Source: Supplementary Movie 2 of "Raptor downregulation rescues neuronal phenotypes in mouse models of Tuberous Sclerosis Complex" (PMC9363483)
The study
The authors use mouse models of Tuberous Sclerosis Complex, in which Tsc1, a negative regulator of mTORC1, is deleted from forebrain cells. They test how genetically lowering the mTORC1 component Raptor or the mTORC2 component Rictor affects signalling, cell size, brain structure, neuronal activity and survival.

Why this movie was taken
It is the Tsc1 knock-out example (Tsc1fl/fl;Rptorwt/wt;Emx1-Cre+) in a set that also has control and Tsc1 knock-out;Raptor-heterozygous cultures. It shows a primary hippocampal culture from a newborn mouse. AAV-jRGECO1a, a calcium indicator driven by the neuronal hSyn promoter, was added on day 2 in vitro, and spontaneous activity was filmed on day 14. Single panel, widefield fluorescence, 10x objective, shown in grey; brighter means higher calcium. Recorded at 8.91 Hz and played at 20 frames per second, described as a 32 second movie; each image seems to appear about twice in the file, so the real time span is uncertain. No clock is printed. Scale bar 250 µm.

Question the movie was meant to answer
What spontaneous calcium activity do these neurons show, in which cells, how often, and how is it related between cells?

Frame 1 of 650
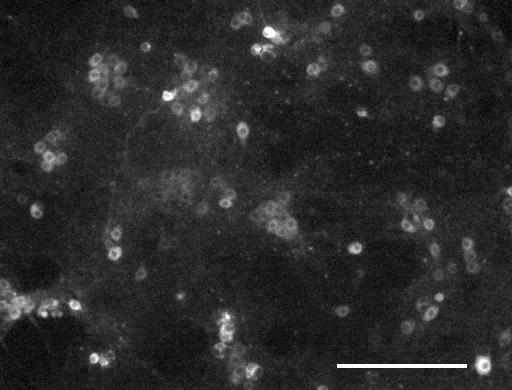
This culture is a network of hippocampal neurons, two weeks old, an age at which such cells have usually grown axons and dendrites and formed working synapses. When a neuron fires, voltage-gated channels, and in many cells NMDA receptors, admit calcium; jRGECO1a binds it and brightens within tens of milliseconds, then dims over roughly a second as pumps and exchangers clear it. Glutamatergic cells excite one another while GABAergic interneurons restrain them, so that balance decides whether cells fire alone or in shared bursts. Here the Emx1-lineage neurons, mostly excitatory, lack Tsc1, which releases mTORC1 from its brake; interneurons, from other lineages, should largely keep Tsc1. The movie asks whether this network fires excessively or in synchrony.

At this moment the network looks mostly quiet. Most somata, single or clumped, show a dim ring around a dark centre, because the indicator is kept out of the nucleus, and almost no neurites stand out apart from one thin process running from near a bright cell among the upper clusters. A few somata are much brighter, but one frame cannot separate firing from strong indicator expression or chronically high calcium in unhealthy cells; only change over time will.

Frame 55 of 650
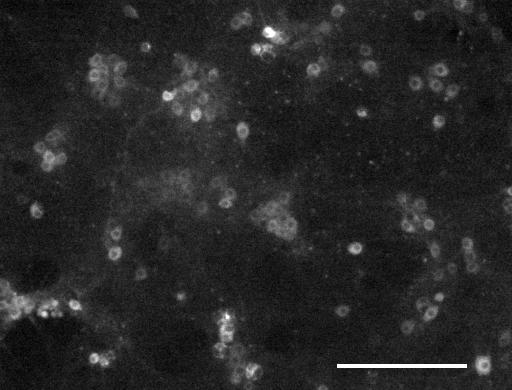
The network stays quiet over these roughly 3 to 6 seconds: no shared burst recruits the clusters, and no soma flashes on its own. It is not fully at rest at the start, however. About a third of the somata, including many of the brightest, lose calcium smoothly through the interval, and most others are close to their resting level. That is the decline expected while pumps and exchangers clear calcium after firing, so a shared burst probably ended shortly before the recording began.

The large, bright neuron near the lower right corner shows this best, dimming until its dark nucleus stands out. The bright soma at the upper end of the long thin process also dims steadily, so part of its brightness was calcium and not only strong expression. The process itself fades slightly with no rise of its own, which gives no sign of separate spiking. Slow clearance over seconds in these two bright cells, when the mesh is already dark, may reflect a large calcium load or strong buffering by much indicator.

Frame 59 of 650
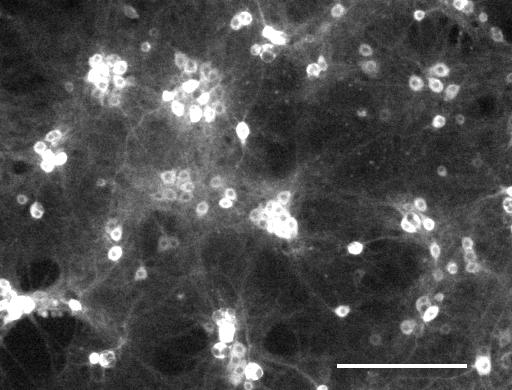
The network fires its first shared burst of the movie. Calcium rises slightly in several clusters and in the neurite mesh by frame 56, then strongly in most somata by frame 59, roughly 0.2 to 0.45 seconds in all. No wavefront is visible across this field of about 1 mm. Recurrent glutamatergic synapses probably drive this: a few spikes recruit neighbours faster than inhibition can stop them, and spikes plus NMDA receptors load calcium. Dendrites and axons brighten too, exposing dark, neurite-poor gaps, and formerly invisible neurons emerge.

A few compact bright bodies, such as the isolated one right of the upper clusters, do not rise, so they are probably unhealthy or dead cells. Several other steadily bright somata do join, so they were live neurons between bursts. The long process now appears to reach the bright soma at its upper end, its likely owner. Synchrony alone does not implicate Tsc1 loss, since healthy cultures of this age also burst.

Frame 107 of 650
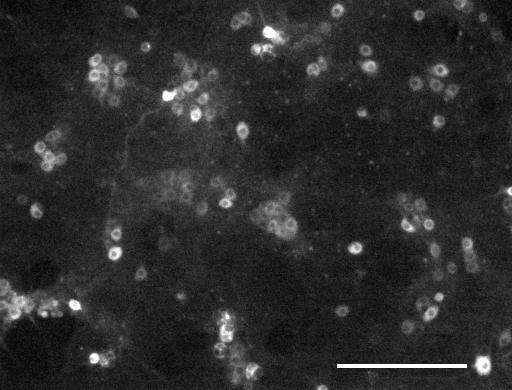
The shared burst ends unevenly, and the network refires once strongly before it clears its calcium. The neurite mesh and most clusters lose much of their signal by about frame 71, as thin processes with little volume empty first. Small shared ripples then interrupt the decline until about frame 83, and after a dip at 89 the clusters and mesh rise together again at 91 to 93, by about a third of the first burst's size. Calcium falls to frame 107 after that. Pumps and exchangers alone should give a smooth decline, so recurrent excitation kept re-igniting the network, probably helped by slow NMDA-receptor currents. Inhibition, transmitter depletion and potassium currents could each have ended these firings; the movie cannot separate them.

Some cells outlast their neighbours. The long process is brighter at frame 67 than at the burst's peak and stays lit through frame 99, while the soma at its upper end remains very bright, although near the top of the display range. This strengthens the case that this cell owns it, with prolonged spiking or slow clearance. One neuron in the upper right keeps brightening to about frame 67, so it probably fires late. Whether these are interneurons is unknown.

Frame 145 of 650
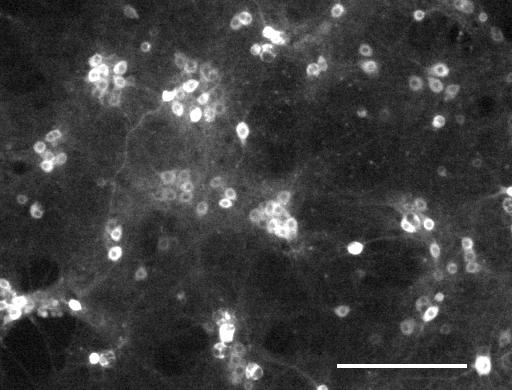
The network bursts again, then refires before it has cleared its calcium. Somata and neurites keep dimming to about frame 113, then brighten together across nearly all clusters by 115, to a peak near 117 that is about 60% as large as the first. They dip to 125, rise again at 127, ripple near 133 and 137, dip to 143 and rise once more at 145. These rises are roughly 0.3 to 1.4 seconds apart, too close together for calcium to clear, so somata stay raised throughout. The successive peaks do not climb, so each refiring probably recruits the network more weakly or more briefly than the burst that opened the run.

Slow NMDA-receptor currents and lingering asynchronous glutamate release probably keep neurons near threshold, while partial transmitter depletion or potassium currents impose the dips. Weak inhibition could contribute.

The long process nearly fades at frame 113 and returns with the clusters, so its cell follows the network. The teardrop-shaped neuron below the upper cluster lights its thin neurite on the stronger rises, while the compact body to its right still does not join. Without the control culture, none of this can be assigned to Tsc1 loss.

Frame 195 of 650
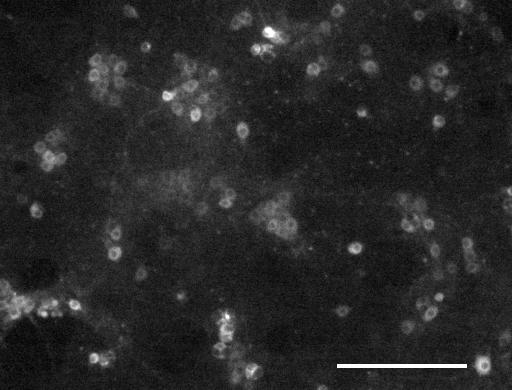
The network stops firing together and returns to rest: after the rise at frame 145 no rebound interrupts the decline, so whatever was re-igniting it has failed. Calcium falls fastest up to about frame 170, when the neurite haze thins and somata in all clusters dim together, then creeps down to frame 195. That is the smooth decay expected once spiking stops and pumps and exchangers work alone, and it supports the view that the earlier ripples and rebounds were real firing. Depleted transmitter and calcium-activated potassium currents probably now outweigh recurrent excitation.

Neurons in the diffuse central cluster fade almost into the background, so their earlier brightness was largely activity. The teardrop neuron dims until its nucleus shows again. The long process fades to its resting level, while its presumed soma dims more slowly, as does the large lower-right neuron, so these two cells clear calcium late.

No cell goes against the trend. The compact body right of the teardrop neuron only looks more distinct because the haze around it falls, and it remains a poor candidate for a firing neuron.

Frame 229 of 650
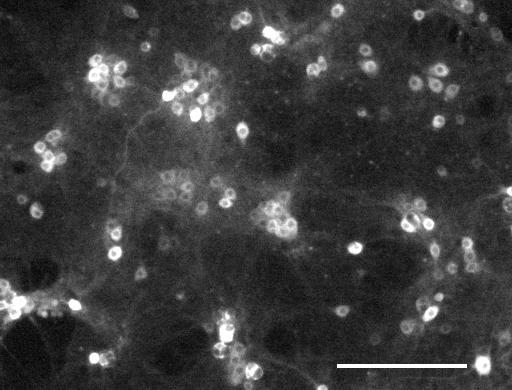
The rested network fires a third shared burst, so it has regained excitability. From near-baseline at frame 195, somata in almost every cluster and the neurite mesh gain most of their signal by frame 197, within about 0.1 to 0.2 seconds, and peak by 199. Recovered transmitter stores and faded potassium currents probably let a few spikes recruit everyone through recurrent glutamatergic synapses. The diffuse central group resolves into individual neurons again, and a fine neurite crosses the long process.

The decline is not smooth. The network refires at about frame 211, ripples near 219, dips to 227 and then rises sharply at 229, by about 40% of this burst's first rise and in every cluster. Like the run after the second burst, this points to residual excitation repeatedly re-igniting neurons near threshold. The long process peaks a few frames after the mesh and outlasts the fine neurites around it, perhaps through prolonged spiking or its larger calibre.

The compact body right of the teardrop neuron loses contrast only because the neurite haze around it brightens, so it shows no response of its own.

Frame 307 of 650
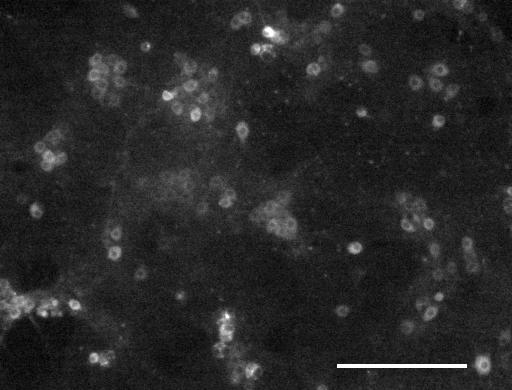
The network falls silent again: the refiring that began at frame 229 peaks by about 231, is not followed by another, and calcium then drains from every cluster over roughly 4 to 9 seconds in all. Most of the loss comes by about frame 255, then levels close to baseline through frame 307, as expected when spiking stops and pumps and exchangers work alone. Recurrent excitation has probably dropped below threshold while transmitter stores refill and potassium currents fade. No soma flashes on its own during this pause, so the neurons seem to fire with the network or hardly at all.

The neurite mesh clears early. The long process is still distinct at frame 242, then fades almost completely while its presumed soma stays fairly bright. Neurons of the diffuse central group merge back into haze, and the large lower-right neuron, slower to clear than most, shows its nucleus again.

The compact body right of the teardrop neuron and other small bodies stand out more as the haze between cells falls, without brightening themselves, so there is no sign of calcium entry there.

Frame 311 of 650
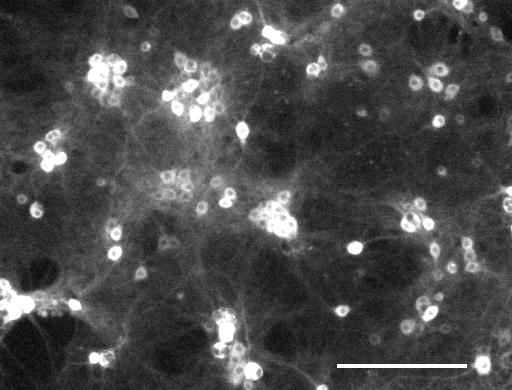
The network fires a fourth shared burst, recruited as abruptly as the third. From near rest at frame 307, neurons in almost every cluster and the neurite mesh brighten by frame 308, within about a tenth of a second, and climb further by frame 311. All clusters gain most of their rise at once; the upper-right group trails slightly, but the sampling is too coarse to show where firing began. Recurrent glutamatergic excitation probably recruits the network, with continued spiking and NMDA-receptor entry adding calcium. Onsets of the bursts are so far growing further apart, roughly 60, 80, then 110 frames, so there may be no fixed pacemaker, though four bursts are few.

The teardrop neuron now shows fine neurites at both ends, and an isolated neuron right of the central cluster lights a long curved one. The compact body right of the teardrop neuron barely changes while the haze around it rises, so it looks dimmer only by comparison and still behaves as a dead or non-firing body.

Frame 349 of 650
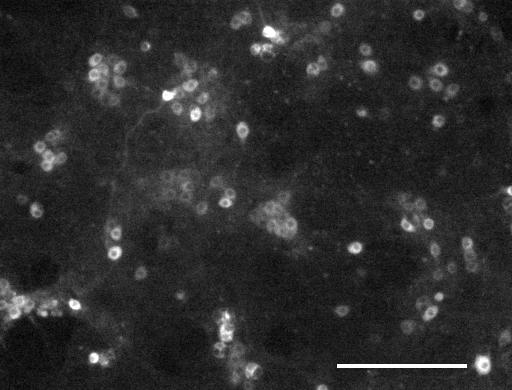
The fourth burst winds down, but its neurons do not stop together. Calcium drops sharply by frame 324, when the neurite mesh thins and the packed central cluster resolves into separate dim cells. The decline then becomes a series of small shared ripples, near frames 327, 335 and 341, before falling again by 349. Weak residual firing probably slowed the decline, as after the first burst, but no strong collective re-ignition follows over these roughly 2 to 4 seconds.

Individual cells repeat their own patterns. The long process stands out best at about frames 315 to 330, after the peak, and its presumed soma stays bright, so this neuron probably keeps spiking once its neighbours quiet, although slower clearance could also do this. The upper-right neuron that kept brightening in the first burst does so again, reaching its maximum about ten frames after onset while the cell just above it is already dimming. The same lag in the same cell suggests a repeatable delay in its firing or calcium handling.

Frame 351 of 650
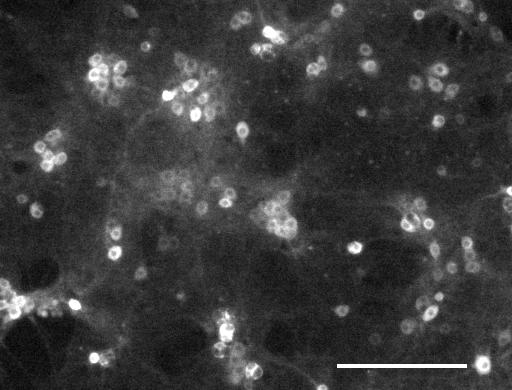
The network fires together again, before the calcium from the fourth burst has fully cleared. Within about 0.1 to 0.2 seconds, somata in most clusters and the neurite mesh brighten, and neurite-poor gaps stand out dark again. A neuron at the right edge and one at the lower edge light single neurites. Recurrent glutamatergic synapses can recruit a field this wide that fast, probably from cells still near threshold after the residual firing.

The rise is weaker than a burst from rest but evenly shared: each cluster, including the diffuse central group, gains roughly a third to two fifths of what it gained in the first burst. The teardrop neuron gains rather less. The long process does not rise with the mesh and looks fainter against it, so its neuron probably has not yet joined, which fits its late peaks in earlier bursts.

This start comes only about 42 frames after the last, so intervals do not simply lengthen. Timing is irregular, and the partial clearance and smaller size suggest a refiring more than a separate fifth burst.

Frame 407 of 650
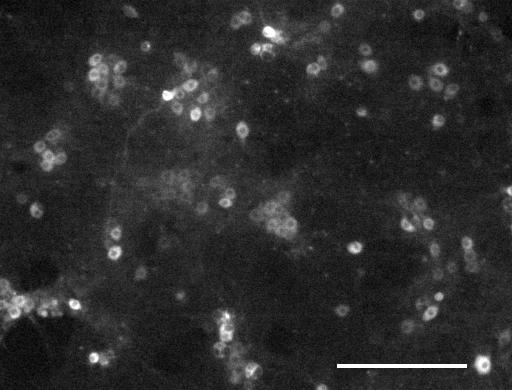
The network refires strongly twice more, so the rise at frame 351 is best read as part of one prolonged, repeatedly reigniting episode. Calcium eases by frame 365, recovers in most clusters and the neurite mesh by 369, sags through 391, rises again at 393 to 395, then falls steeply by 407. Smaller shared ripples near 359, 377 and 383 lie between. Somata never return to rest between these peaks, as in the second burst's run, so recurrent excitation probably keeps restarting from cells still near threshold until depleted transmitter or potassium currents dampen it. The main peaks are roughly 1 to 3 seconds apart. Dense hippocampal cultures in other work also produce such superbursts, trains of short bursts (PMC5802926), so refiring alone is not a sign of Tsc1 loss.

The diffuse central group resolves into separate neurons on the stronger rises, and the teardrop neuron lights its thin neurite. The long process appears by 360 and is still distinct at 379 as the mesh thins, supporting late, prolonged firing by its neuron. By 407 it fades with the others, and its presumed soma dims too, so part of that soma's brightness was activity.

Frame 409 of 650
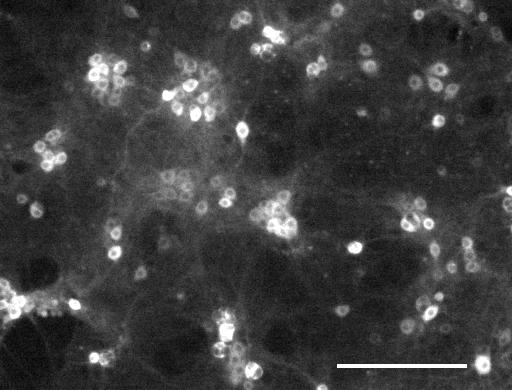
The network refires before it has come to rest, so the steep fall at frame 407 was only another trough in the same episode. Most somata and the neurite mesh brighten by frame 408, within about a tenth of a second. So fast a return probably means that many excitatory neurons stayed near threshold with transmitter still to release, and recurrent synapses recruited them almost at once.

Recruitment is broader and stronger than at frame 351: clusters gain close to half of what they gained in the first burst, and the upper-right group gains nearly the same share as the rest. The teardrop neuron brightens strongly, almost to its level in a burst from rest, and shows neurites at both ends; the diffuse central group resolves into separate cells, and a neuron at the lower edge lights a long neurite. The packed central cluster reaches its level at once. A larger response after a longer, deeper trough would fit partial recovery of transmitter stores, though one instance cannot show this.

The long process gains little at onset, as at frame 351, consistent with late firing.

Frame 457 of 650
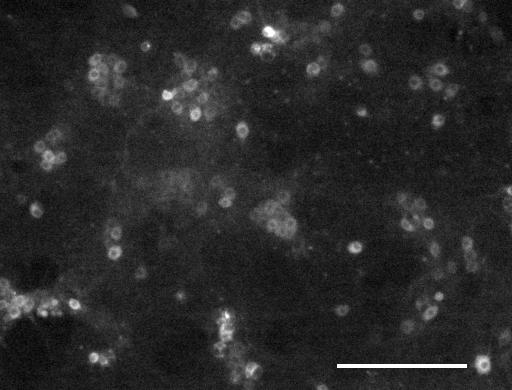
The network finally ends its long episode: after one more peak, the neurons stop firing together and clear their calcium without a visible rebound. Most somata and the neurite mesh stay bright through frame 417, fall steeply by 433, then dim slowly to 457, roughly 2.5 to 5.5 seconds in all. This fast-then-slow decline resembles those after the second and third bursts and fits pumps and exchangers working with little further spiking. Depleted transmitter and potassium currents, built up over repeated refiring since frame 308, probably now hold recurrent excitation below threshold.

Cells leave the burst at different times. The packed central cluster is already dimmer by frame 425, while the teardrop neuron and several upper-cluster neurons remain bright until then. The long process peaks late again, at 417, and fades almost completely by 457; its presumed soma dims too but stays brighter than its neighbours. Neurons of the diffuse central group sink back into haze, so most of their signal was activity.

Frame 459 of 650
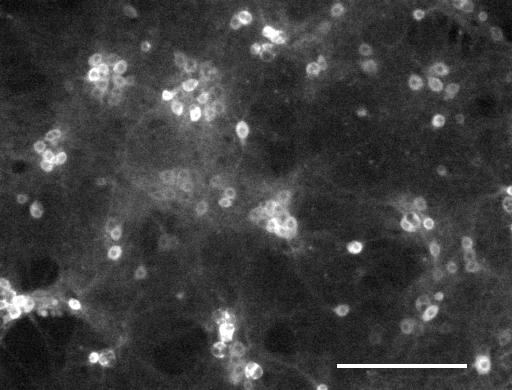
The network fires another shared burst, rising from close to rest within about 0.1 to 0.2 seconds. Somata in nearly every cluster and the neurite mesh brighten together, exposing dark, neurite-poor gaps, again too fast to show where firing began. Recurrent glutamatergic synapses probably recruit the field once a few cells spike.

This comes only about 40 frames after the last peak, so the depletion or potassium currents I thought were suppressing the network at frame 457 were already insufficient. The longest episode was not followed by the longest rest, which argues against simple fatigue as the only timer; chance variation in the triggering spikes may matter too.

Recruitment repeats earlier patterns. All clusters rise in near-equal step, the teardrop neuron lights its lower neurite, and the diffuse central group resolves into cells. The long process does not stand out yet, consistent with its neuron's late firing. The compact body right of the teardrop neuron changes only with the haze around it, so it still takes no part.

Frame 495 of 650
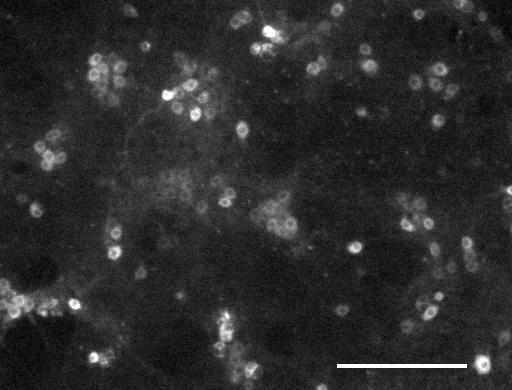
The network completes this burst with only weak refiring: most somata and the neurite mesh peak by about frame 463, lose much of their signal by 479, show small shared rises at about 481 and 485, then dim steadily to 495, roughly 2 to 4 seconds after onset. The larger of these is only about an eighth of the first burst's size, unlike the strong refiring of the long episode before it. Transmitter stores may have recovered enough to start a burst but not to sustain strong refiring, though chance could also explain the difference.

Individual cells again leave at different times. The long process joins by 465, so its lag is under about 0.7 seconds, yet it outlasts the mesh and is still faintly lit at 495, consistent with prolonged spiking or slower clearance in a larger neurite. The upper-right neuron that peaked late in the first and fourth bursts does so again, about ten frames after onset, and stays raised as its neighbours dim, which supports a cell-specific delay. The large lower-right neuron also stays bright, while the diffuse central group fades back into haze.

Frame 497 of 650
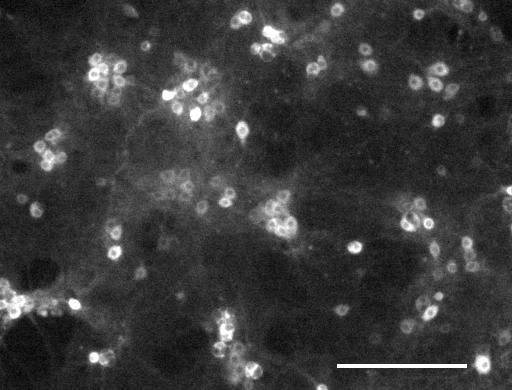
The network fires together again, recruited within about a tenth of a second, roughly 2 to 4 seconds after the previous onset. Somata in most clusters and the neurite mesh rise together from low but not fully cleared calcium, again too fast to reveal an origin. The rise is little more than a third of the first burst's size and starts from about the same level as the refiring at frame 351, so this is as likely a late refiring as a separate burst. Recurrent glutamatergic excitation therefore recovered quickly, so any fatigue that ended the last burst was brief, and my separation of "starting" from "sustaining" capacity is hard to defend.

All clusters join to a similar degree, the diffuse central group resolves into cells, and the teardrop neuron lights its lower neurite. Neurons at the right and lower edges light the single neurites seen at frame 351. The late-peaking upper-right cell, still raised at 495, gains little beyond the surrounding haze. The long process gains little, consistent with its neuron's lag.

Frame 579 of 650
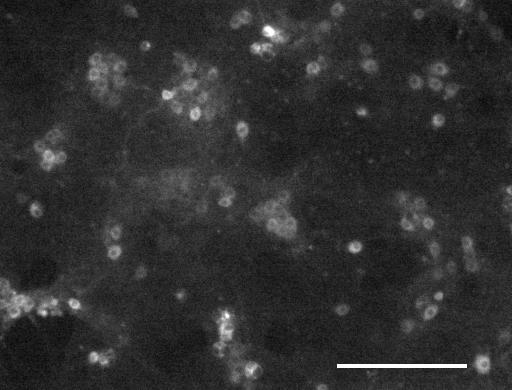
The network stops bursting and stays near rest for most of these roughly 4 to 9 seconds, the longest stretch without shared firing so far. After a peak near frame 499, somata in nearly every cluster and the neurite mesh lose much of their calcium by frame 511, then dim more slowly to about 527, as pumps and exchangers would produce once firing ends. The whole field then brightens slightly between about 529 and 533 and stays so, dark cell-free gaps included, so this is a change in illumination or background and not calcium. Beneath it the somata go on dimming or hold steady, and no soma flashes on its own, so the neurons are silent between shared bursts as far as this indicator shows.

The long process peaks only slightly after the mesh this time and then fades with it, so its late firing is less marked in this small event. It stays at its resting level through frame 579, which gives no sign that its neuron spikes alone.

Such a silence probably lets transmitter stores refill and potassium currents fade, though the frames do not report either.

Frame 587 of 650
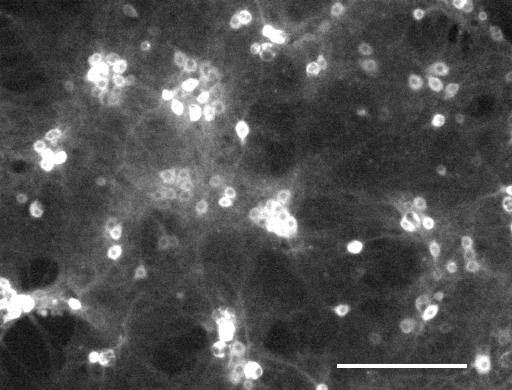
The network ends its long pause with another shared burst, and the switch is abrupt: neurons hold near rest through frame 585, then somata in every cluster and the neurite mesh are close to full brightness by 587, within about 0.1 to 0.2 seconds. No cluster visibly ramps up first, so a few spikes below detection probably tipped recurrent glutamatergic synapses into recruiting the field. About 90 frames of rest since the last onset should have let transmitter stores refill and potassium currents fade, which fits the broad recruitment: the diffuse central group resolves into cells, and neurons at the right and lower edges light their neurites again. The burst is nevertheless no larger than the first, third or fourth, so the longest silence did not buy the biggest response.

The long process shows no rise before the burst and has barely joined at 587, so nothing indicates that its neuron triggers it. The late-peaking upper-right soma again lags, gaining little more than the haze around it. The compact body right of the teardrop neuron rises no more than that haze, so it still shows no activity.

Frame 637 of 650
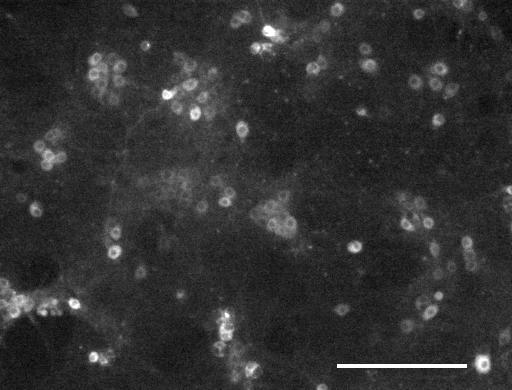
The network lets this burst run down over roughly 2.5 to 5.5 seconds, with several weak refirings but no strong re-ignition. The neurite mesh and packed central cluster lose much of their signal by frame 597. Small shared rises then slow the decline, near 601, 609 and 619, across all clusters, so calcium stays raised until about 620 before falling smoothly. Residual recurrent excitation probably kept re-firing a network too depleted or too inhibited to burst fully. By 637 the diffuse central group is haze again.

Some neurons run on their own schedule. The long process, barely visible at 587, stands out along its length by 595, stays distinct through 629 and then fades, while its presumed soma remains bright. This supports late, prolonged firing, though slower clearance could contribute. The late upper-right neuron again reaches its maximum well after its neighbours. The large lower-right neuron rises with the network and is still bright at 637, so its peculiarity is slow clearance and not a late start. Such cells could have slower synaptic drive, different intrinsic currents or different calcium buffering; their identity, and any role of Tsc1 loss, remains unknown.

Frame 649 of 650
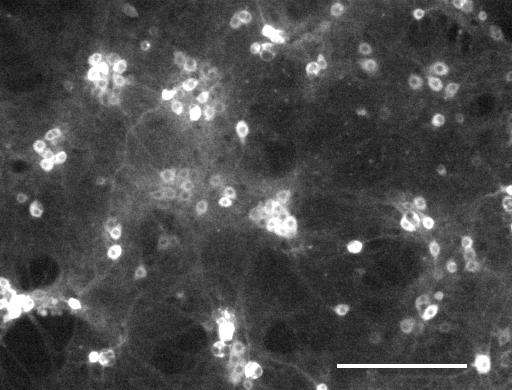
The network fires a last shared burst as the recording ends, about 60 frames after the previous onset. It stays near rest through frame 643. By 645 every cluster and the neurite mesh have gained about a quarter of their rise, and by 647 nearly every cluster is bright, roughly 0.2 to 0.45 seconds in all. Such a small first step, also seen before the first burst, could be a brief build-up of recurrent glutamatergic excitation, or simply an image taken just as firing began. Because all clusters take it equally, no origin is visible.

The diffuse central group resolves into cells, and the upper-right group gains only slightly less than others. The long process is at its resting level at 643 and 645 and is still climbing at 649, so its neuron again trails the mesh, though the recording ends before its peak. The compact body right of the teardrop neuron changes no more than the haze around it.

Overall, these neurons fire almost only in irregular, field-wide bursts, most of which refire, with cell-specific timing inside them; no soma flashes alone between them. Whether Tsc1 loss causes this requires replicated comparison with control cultures.

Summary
This hippocampal culture works as one excitable network. Recurrent glutamatergic synapses probably let a few spikes recruit the field, and spikes plus NMDA receptors admit the calcium that jRGECO1a reports. Pumps and exchangers then clear it, faster from thin neurites than from somata. Frames 1 to 650 span about 36 or 73 seconds, depending on whether images are duplicated; times below give both.

The recording opens as calcium is still clearing, probably from an earlier burst. Bursts then start from near rest at about frames 57 (3 or 6 s), 197 (11 or 22 s), 309 (17 or 35 s), 459 (26 or 52 s), 587 (33 or 66 s) and 645 (36 or 72 s). Before calcium clears, the network refires strongly at about 91, 115, 127, 145, 229, 351, 367, 393, 409 and 497, with many smaller shared ripples. Depleted transmitter, potassium currents and inhibition could each end bursts; the movie cannot separate them. A slight field-wide brightening at 529 to 533 is not calcium.

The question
The neurons fire almost only in field-wide shared bursts: six from near rest (roughly 5 or 10 per minute, 3 to 17 seconds apart across both timings) and about ten strong refirings, or about 13 or 26 shared events per minute. More than nine in ten of the brighter bodies join a burst from rest, and all clusters rise in near-equal step within about 0.1 to 0.5 seconds, so no origin is visible. No soma flashes alone between bursts. Spikes, cell types, origin and exact rates remain unresolved.

The paper's other movies give context, one culture each. One wild-type culture shows a single strong burst in the same number of frames, with several cells active alone; another shows two strong and about four weaker ones. The Tsc1 knock-out;Raptor-heterozygous culture shows about nine shared rises, mostly without long refiring trains. This fits more frequent shared firing without Tsc1, but single cultures differing in density cannot establish it.

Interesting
First, refiring dominates: most bursts re-ignite before calcium clears, and the longest episode (309 to about 430) was followed almost at once by another burst (459), so fatigue is not the only timer. Dense hippocampal cultures can also make superbursts (PMC5802926), so refiring is not specific to Tsc1 loss. In single-neuron hippocampal cultures, Tsc1 loss weakened inhibitory but not evoked excitatory transmission overall (PMC3922082), yet interneurons here should keep Tsc1. Confidence in refiring is high, in its cause low. Blocking NMDA, GABA-A or potassium channels would test it.

Second, timing inside bursts is cell-specific. One upper-right neuron peaks about 10 to 20 frames after onset in all five completed bursts from rest; the long process trails the mesh by a few frames and outlasts it; its presumed soma and the large lower-right neuron clear slowly. This could mean different synaptic drive, intrinsic currents or calcium buffering. Confidence is high for the upper-right lag, moderate for the process, low for cause. Patch recording during imaging, then staining for GABA and phospho-S6, would test it.

Third, the silence of individual cells between bursts contrasts with lone activity in the first wild-type culture. Stronger coupling, fewer spontaneously active cells or weaker detection of single spikes could explain it. Confidence is moderate for the observation, low for the meaning. Blocking synaptic transmission would show which cells can fire on their own.

